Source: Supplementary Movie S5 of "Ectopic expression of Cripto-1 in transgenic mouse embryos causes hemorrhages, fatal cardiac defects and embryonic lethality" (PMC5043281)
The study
The authors made transgenic mice (RCLG) in which Cre recombinase switches on human Cripto-1, together with luciferase, from the broadly active CAG promoter. Crossing them with EIIa-Cre mice, which express Cre from the early embryo onwards, gives RCLG/EIIa-Cre embryos (called mutant). They ask what sustained Cripto-1 expression does to embryonic development, including the heart.

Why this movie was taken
It is one of a series of recordings of hearts taken from embryos of different ages and watched in vitro. This one shows embryonic day 16.5: control heart on the left, mutant (RCLG/EIIa-Cre) heart on the right, in the same field. Controls elsewhere in the study's EIIa-Cre crosses carry EIIa-Cre only; the movie legend says just 'control'. The legend calls it DIC video microscopy (Nikon AZ-100). No fluorescent marker is described for this movie; the colours are the appearance of the tissue. No clock or scale bar is visible in the frames supplied, and the frame interval and playback speed are not stated.

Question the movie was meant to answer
What movement, if any, does each isolated heart show, and how do the two compare?

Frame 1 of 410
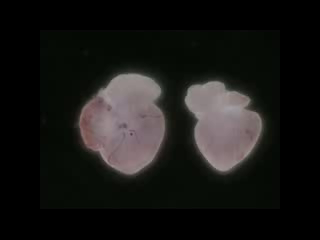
These are two whole mouse hearts, cut free of nerves and circulation at embryonic day 16.5: a control and, beside it, one expressing human Cripto-1 from early development. By this age a normal mouse heart has divided into four chambers, and its coronary vessels are connected to the aorta. It makes its own rhythm. Pacemaker cells of the sinoatrial node fire spontaneously, the impulse crosses the atria, pauses at the atrioventricular node and then spreads through the ventricles, where calcium entry and release make the cardiomyocytes shorten. An isolated heart can therefore keep beating while its cells have energy and ionic balance, so the movie tests whether each heart still generates, conducts and responds to that impulse.

Both hearts have ventricles tapering to an apex, with atrial lobes and probably outflow tissue at the base. The control is larger; blood fills or stains one bulging side chamber, probably an atrium, and fine dark branches, probably blood-containing coronary vessels, cross its ventricles. The mutant is smaller and paler, with only faint dark patches along one ventricular flank. That could mean reduced growth and vascularisation, but blood loss at dissection or a different orientation could also hide vessels. One still frame cannot show whether either heart is beating.

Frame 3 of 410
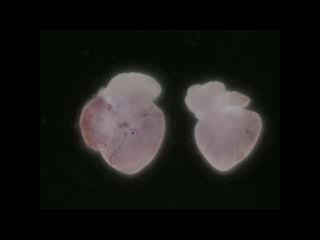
The control heart's wall has begun to move, probably as part of a beat. Its coronary branches and the dark spot on the ventricular face shift slightly toward the base and away from the blood-filled side chamber, mostly in the last step, and the pale lobe at the base bulges a little farther outward. The apex and most of the ventricular outline stay in place, and the vessels move by unequal amounts, so the tissue is deforming or twisting rather than the whole heart drifting. Cardiomyocytes shortening along obliquely wound fibres could pull the surface this way, but so could relaxation or refilling of a chamber. Without a return movement, neither the phase nor a rhythm can be read.

The mutant heart shows no displacement of its atrial lobes, ventricular margin or apex. Its surface marks merely look sharper, probably from video compression. This interval is too short to tell a stopped heart from one resting between beats.

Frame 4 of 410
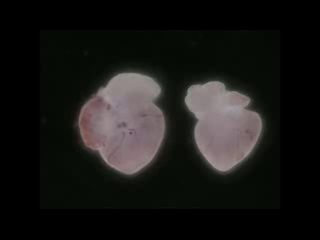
The control heart's wall now swings back, giving the return stroke that was missing and making a beat the likeliest explanation. The ventricular vessels and dark spot move toward the blood-filled side chamber, opposite to their earlier shift, but the spot has not yet dropped back from the base. The apex hardly moves, so the muscle is deforming or twisting rather than the whole heart drifting. The side chamber's outer wall, drawn in a moment ago, bulges well outward as the far ventricular margin moves slightly in and the pale basal lobe flattens a little.

A ventricle that narrows while its neighbour swells is more like a contracting than a relaxing one. If the side chamber is an atrium, the first stroke may have been its contraction and this one the ventricle's. Simple relaxation and untwisting after a first ventricular contraction, or some rocking, would look similar. One reversal does not establish a regular rhythm.

The mutant heart's atrial lobes, ventricular margin and surface marks stay in place through this stroke, though it could still be between beats.

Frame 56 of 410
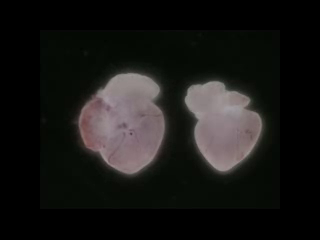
The control heart keeps a brisk beat, completing six more strokes. In each, the ventricular spot and vessels jump toward the base and away from the blood-filled side chamber as that chamber's outer wall draws in and the pale basal lobe rises; the wall then swings back while the side chamber bulges out. The strokes begin six to ten frames apart, so sinoatrial pacemaker cells are probably still firing and the impulse still reaches muscle able to shorten and relax.

The last stroke begins around frame 48. By the end the heart is between beats: the side chamber's outer wall creeps inward, the far ventricular wall eases outward and the spot drifts back, while the basal lobe stays low. This fits passive refilling of the ventricle, although slow elastic recovery after twisting could look the same. The lobe's free edge has also moved in gradually over many beats, so its position does not mark a separate contraction.

The mutant heart shows no deformation of its atrial lobes or ventricle through these six control beats, which makes arrest more plausible without excluding rarer or very weak beats.

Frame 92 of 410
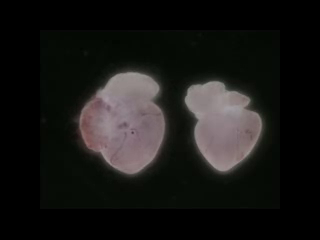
The control heart keeps beating. Its ventricular spot and vessels shift toward the base and away from the blood-filled side chamber three times, returning each time, and start a fourth stroke at the end; the strokes begin nine to twelve frames apart. In the current pose the side chamber's outer wall is drawn in and the pale lobe has risen at the base, while the apex moves little. Such recurring, uneven deformation without nerves or circulation is best explained by pacemaker cells, probably in the sinoatrial node, still firing and the impulse still reaching muscle able to shorten and relax.

During each return, the side chamber bulges as the far ventricular wall moves slightly in. That order fits an atrium shortening first and the ventricle after an atrioventricular delay, but a ventricle moved passively by contracting atria, or a heart rocking as it beats, could do something similar, so conduction through to the ventricle is likely rather than proven.

The mutant heart's atrial lobes, ventricular margin and surface marks stay fixed through these control beats. Failed pacemaking, conduction or contraction, or damage during isolation, could explain its stillness.

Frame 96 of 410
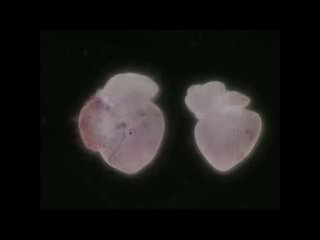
The control heart is completing another beat, and its ventricle is probably shortening as its neighbour swells. The dark spot and lower vessel swing back toward the blood-filled side chamber, in two steps, first sideways while still raised toward the base and then apexward. They pass the position held before the stroke, and the far ventricular wall ends slightly farther in than before it. Muscle that had only relaxed would be expected to settle near its starting pose, so this overshoot and narrowing fit ventricular contraction better, though elastic recoil can also overshoot. In cardiomyocytes generally, calcium entry triggers more calcium release from the sarcoplasmic reticulum, and cross-bridges then pull the wall inward.

The side chamber's outer wall moves outward during the same stroke, and the pale basal lobe sinks and draws in, mostly late. If the side chamber is an atrium, it has finished contracting and is being stretched or displaced by the ventricle.

The mutant heart shows no matching movement in its atrial lobes or ventricle, so still no sign of even a weak beat.

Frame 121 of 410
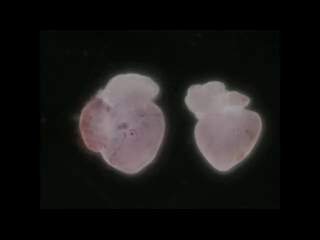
The control heart makes two beats in quick succession and then takes a long rest. Strokes begin near frames 100 and 106, each carrying the ventricular spot toward the base and away from the blood-filled side chamber and back, the second being weaker. A beat arriving this early may find the ventricle incompletely filled and its calcium release incompletely recovered, which would explain the smaller stroke.

During the rest, the spot creeps slowly away from the side chamber and slightly apexward, the chamber's outer wall draws in little by little, and the far ventricular wall eases outward; the chamber's lower margin stays put. This lasts longer than a whole beat, too long for an atrial contraction, and fits blood or fluid passing into a relaxed ventricle, or slow elastic recovery of twisted muscle. A little turning of the unanchored heart could add to it. The length of the pause suggests that pacemaker firing or conduction is uneven.

The mutant heart's atrial lobes, ventricular margin and apex remain fixed through two control beats. This adds to the case for arrest or very infrequent beating, but still cannot separate a Cripto-1 effect from damage during isolation.

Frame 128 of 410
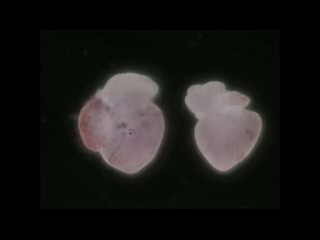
The control heart beats again after its long rest, with one of its largest strokes so far. The ventricular spot and vessels jump toward the base and away from the blood-filled side chamber, that chamber's outer wall draws in further, its lower margin pulls up toward the base, and the pale basal lobe rises. They then swing back toward the chamber, quickly at first and then more slowly, while its outer wall bulges outward, its lower margin drops apexward again and the far ventricular wall moves in.

If the chamber is an atrium, this order fits atrial shortening in the first step, a short atrioventricular delay, then ventricular shortening as the atrium is stretched. A strong beat after a long rest is expected of muscle that has had more time to fill and to reload calcium stores. The apex moves much less, so rocking alone explains the movement poorly, though a twisting ventricle could also push the side chamber outward.

The mutant heart's atrial lobes and ventricle remain still throughout, including when the control's atrium would be contracting. It therefore shows no atrial beating that fails to reach the ventricle, as simple conduction block would produce.

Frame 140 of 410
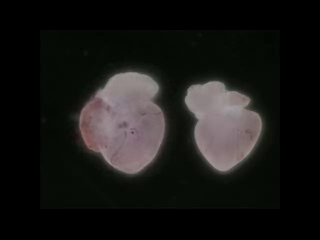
The control heart makes a small early beat, rests briefly, then starts a full one. Soon after the last beat, the ventricular spot shifts away from the blood-filled side chamber and slightly toward the base, with only a slight rise of the pale basal lobe and little narrowing of the ventricle afterwards. Coming about seven frames after its predecessor, it may be an early impulse reaching muscle that has not fully recovered.

The spot and chamber wall then creep back as in other rests, probably diastole, when working cardiomyocytes are electrically quiet and pacemaker cells drift toward their next firing threshold. In the last step the wall moves abruptly: the spot and lower vessel shift away from the side chamber and toward the base, that chamber's outer wall draws in, its lower margin pulls up and the lobe rises sharply. The apex barely moves. Whether this step is the atrium shortening or the ventricle twisting and pulling its neighbour cannot be told until the return stroke.

The mutant heart stays still through the small beat, the pause and the full stroke, showing neither atrial nor ventricular contraction.

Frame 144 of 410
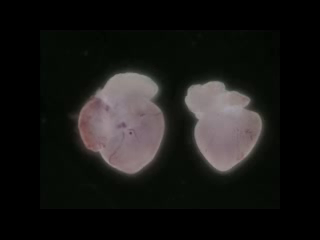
The control heart holds its stroke briefly and then completes the beat in two steps. First the ventricular spot and lower vessel swing back toward the blood-filled side chamber, whose outer wall jumps outward, while the spot stays raised toward the base and the pale basal lobe stays high. Only then does the spot drop apexward, as the far ventricular wall moves in and the lobe sinks. The apex shifts much less.

An atrium beating ahead of its ventricle should re-expand while the ventricle is still shortening, and that is the order seen here: the side chamber bulges first and the ventricle reaches its narrowest later. This favours an atrial stroke followed by a ventricular one over a ventricle simply pulling and releasing its neighbour. The displacements are small, however, and some could be the heart rocking. In cardiomyocytes generally, force outlasts the calcium peak slightly and falls as calcium is removed and cross-bridges detach.

The mutant heart's atrial lobes, ventricular margin and apex remain still through the whole stroke.

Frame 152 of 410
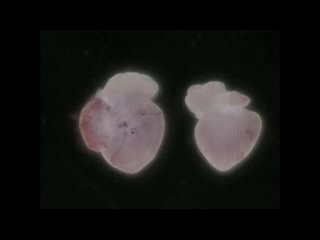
The control heart recovers from its beat and starts the next. The ventricular spot and vessels first creep away from the blood-filled side chamber with little movement toward the base, while the chamber's outer wall draws in steadily and the far ventricular wall eases outward. In the last step the spot and vessels jump toward the base, the chamber's lower margin pulls up sharply toward the base and the pale basal lobe rises, as in earlier beats; the apex barely moves.

The slow phase begins as soon as the previous beat ends and fills the whole rest, so it fits ventricular refilling or slow elastic recovery better than an atrial contraction. The fast step is then the likelier atrial stroke, if the side chamber is an atrium, with the ventricle to follow after atrioventricular delay. A ventricular twist remains possible. Fast strokes begin about twelve frames apart here, but beats have come both sooner and later, so the rhythm is not steady.

The mutant heart's atrial lobes and ventricle stay still through both phases.

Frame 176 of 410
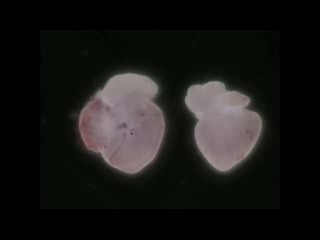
The control heart finishes the beat that was under way, rests, makes one further full beat and rests again. The ventricular spot and lower vessel first swing back toward the blood-filled side chamber as its wall bulges out and the pale basal lobe settles. After a slow recovery, the spot jumps toward the base and away from the side chamber again; the chamber's outer wall draws in, its lower margin pulls up and the lobe rises by as much as in earlier beats. The sideways movement reverses before the spot drops from the base, and the ventricle is then at its narrowest.

This beat follows the last by about fourteen frames, against about twelve before, so pacemaker firing continues with some variation. The side chamber draws in during the fast step and bulges before the ventricle is narrowest, which again suits an atrial stroke followed by a ventricular one, if the chamber is an atrium.

The mutant heart's atrial lobes, ventricular margin and apex stay still throughout.

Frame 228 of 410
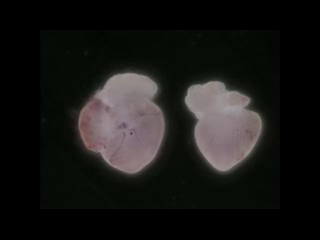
The control heart keeps beating, with four full strokes in this stretch, beginning near frames 180, 195, 206 and 222. Each time the ventricular spot and vessels jump away from the blood-filled side chamber and toward the base, the chamber's outer wall draws in and the pale basal lobe rises; the chamber then bulges and the far ventricular wall moves in before a slow recovery. The strokes are eleven to sixteen frames apart and similar in size, so pacemaker firing, conduction and muscle shortening all persist.

The rests are longer than in the earliest part of the recording, when beats began six to ten frames apart. If the frames are evenly spaced, the pacemaker has slowed, as can happen when an isolated heart cools or runs short of oxygen, but nothing here reports temperature, oxygen or energy supply. By the end the heart is recovering from the fourth beat, with the lobe's free edge drawn in a little.

The mutant heart's atrial lobes, ventricle and apex remain still through all four control beats.

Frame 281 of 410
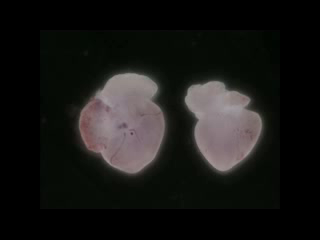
The control heart beats four more times, with strokes beginning near frames 234, 251, 261 and 271. The pattern is unchanged: a fast shift of the ventricular spot away from the blood-filled side chamber and toward the base, with that chamber drawing in and the pale basal lobe rising, then a return as the chamber bulges and the far ventricular wall moves in. The intervals range from ten to about seventeen frames, so the rhythm is uneven but the muscle answers each impulse with a similar stroke.

In each rest, and again at the end, the spot creeps away from the side chamber as the chamber's outer wall draws slowly in. This slow phase stretches when the rest is longer, which fits gradual refilling or elastic recovery. Variable rests could come from the pacemaker itself or from impulses that fail to leave the sinoatrial node, and the movie cannot separate these.

The mutant heart's atrial lobes, ventricular margin and surface marks do not move through any of these beats.

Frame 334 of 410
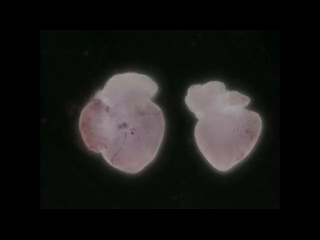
The control heart completes four further beats and is in a fifth at the end, with strokes beginning near frames 284, 295, 306, 322 and 334. Its ventricular spot and lower vessels jump toward the base and away from the blood-filled side chamber as the pale basal lobe rises, then swing back while the side chamber bulges outward. The apex moves much less. The intervals are eleven to sixteen frames, much as in the preceding stretch, so pacemaker firing and contraction are holding up rather than failing.

In several of these beats the side chamber is already drawn in by slow creep before the fast step, so it moves little further at the stroke; its lower margin still pulls up toward the base each time. If it is an atrium, it may already have passed much of its contents to the relaxed ventricle. The last pose is the start of a stroke, with the spot swung away but not yet fully raised toward the base.

The mutant heart's atrial lobes and ventricle stay still through all of these strokes, which again favours arrest without revealing its cause.

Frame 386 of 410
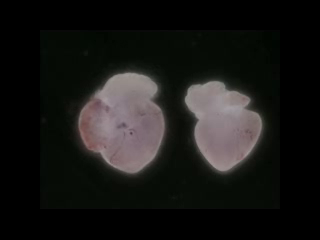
The control heart finishes one beat and makes four more, beginning near frames 353, 365, 375 and 382. The first follows a rest of about nineteen frames, the longest in the recording so far, and the last comes only about seven frames after its predecessor. Each still carries the ventricular spot toward the base and away from the blood-filled side chamber, with the pale basal lobe rising, and each is followed by a return as the side chamber bulges and the far ventricular wall moves slightly in.

Such a mixture of long and short rests means that impulse formation or its exit from the sinoatrial node is irregular, although every stroke seen involves both basal chamber and ventricle. By the end the wall is recovering, with the spot back toward the side chamber, that chamber's outer wall out and the lobe settled.

The mutant heart's atrial lobes, ventricular margin and apex remain still, with no contraction or recoil during the control's long rest or its beats.

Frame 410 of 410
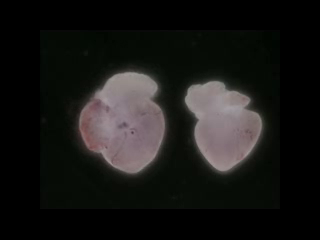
The control heart is still beating as the recording ends: it rests, makes a full beat near frame 398, recovers and has just begun another. In each stroke the ventricular spot and vessels shift toward the base and away from the blood-filled side chamber as the pale basal lobe rises and the chamber's lower margin pulls up, with the apex nearly still. The two strokes are about twelve frames apart, within the range of earlier beats, so the excised heart keeps its own rhythm to the end.

Between strokes the side chamber's outer wall creeps in while its lower margin hardly moves. That slow phase spans the rest and fits refilling or elastic recovery; the fast step is the likelier atrial contraction, if the chamber is an atrium, with the ventricle narrowing afterwards.

The mutant heart's atrial lobes and ventricle stay still, as in every earlier interval. It shows no detectable beating throughout, but one isolated heart cannot reveal whether Cripto-1 disrupted pacemaking, conduction or contraction, or whether it had stopped before or during isolation.

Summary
An isolated heart beats through its own pacemaker and conduction tissue. Atrial muscle normally shortens first, the atrioventricular node delays the impulse, and calcium then triggers ventricular shortening.

The control heart beats from frame 3 to the end, with about 36 strokes and one more starting at frame 410. There is no quiet stretch. Strokes begin 6 to 19 frames apart, averaging about 11: roughly 8 before frame 70 and 13 after frame 140. The rhythm is therefore uneven and, if frames are evenly spaced, slows. In each stroke the ventricular spot and vessels jump toward the base and away from the blood-filled side chamber, that chamber usually draws in and the pale basal lobe rises. The wall then swings back, the side chamber bulges and the ventricle is narrowest about four frames after the stroke began. A slow recovery fills the rest. If the side chamber is an atrium, this fits atrial contraction, atrioventricular delay, ventricular contraction and refilling. Twisting or some rocking could contribute, so the phases are probable rather than proven.

The Cripto-1-expressing heart's atrial lobes, ventricle and apex kept the same shape and position throughout.

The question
The control heart contracts and relaxes repeatedly, whereas the mutant heart shows no detectable movement. Averaged over the control's beats, control chambers move by about half a pixel to a pixel; no part of the mutant moves by even a hundredth of a pixel in time with them, and no separate rhythm appears. Beats rarer than the recording, or so weak that video compression erased them, remain possible.

Why the mutant is still is not answered. Failed pacemaking, conduction or contraction, death before dissection and handling damage all remain possible. In the companion movies the EIIa-Cre mutant hearts at E12.5 to E15.5 are also motionless beside beating controls, so a single handling accident is less likely. One heart per age still cannot show cause or frequency. Without a time scale, the control's rate per minute cannot be given.

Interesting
First, the mutant heart covers about a quarter less area, is paler and lacks the control's fine dark ventricular branches. Cripto-1 may limit myocardial growth or coronary development, but orientation and blood loss could mislead. Confidence is moderate for size and low for vessels. Endothelial staining and measured wall thickness and proliferation in littermates would test it.

Second, mutant atria and ventricle are both still. Simple atrioventricular block is therefore unlikely, since the atria should keep beating; pacemaker failure or general muscle failure fits better. Embryos that never start a heartbeat die before definitive blood stem cells emerge (PMC8692754), so a heart that reached E16.5 probably pumped earlier and stopped later. An E13.5 heart from the study's inducible cross does beat in its companion movie, so the transgene may need early or long expression to stop the heart, if it is the cause. I am fairly sure of the stillness, not its cause. Recording in utero by ultrasound, then pacing with calcium and voltage imaging plus viability staining, would separate these.

Third, the control's pale basal lobe ends with its free edge drawn in, by about 3% of ventricular length, mostly before frame 200. The apex and side chamber shift slowly too, so the heart probably turned slightly, though an atrium gaining tone or emptying remains possible. Confidence is low. Longer timed recording from two angles, with chamber volume measured at matched beat phases, would decide.

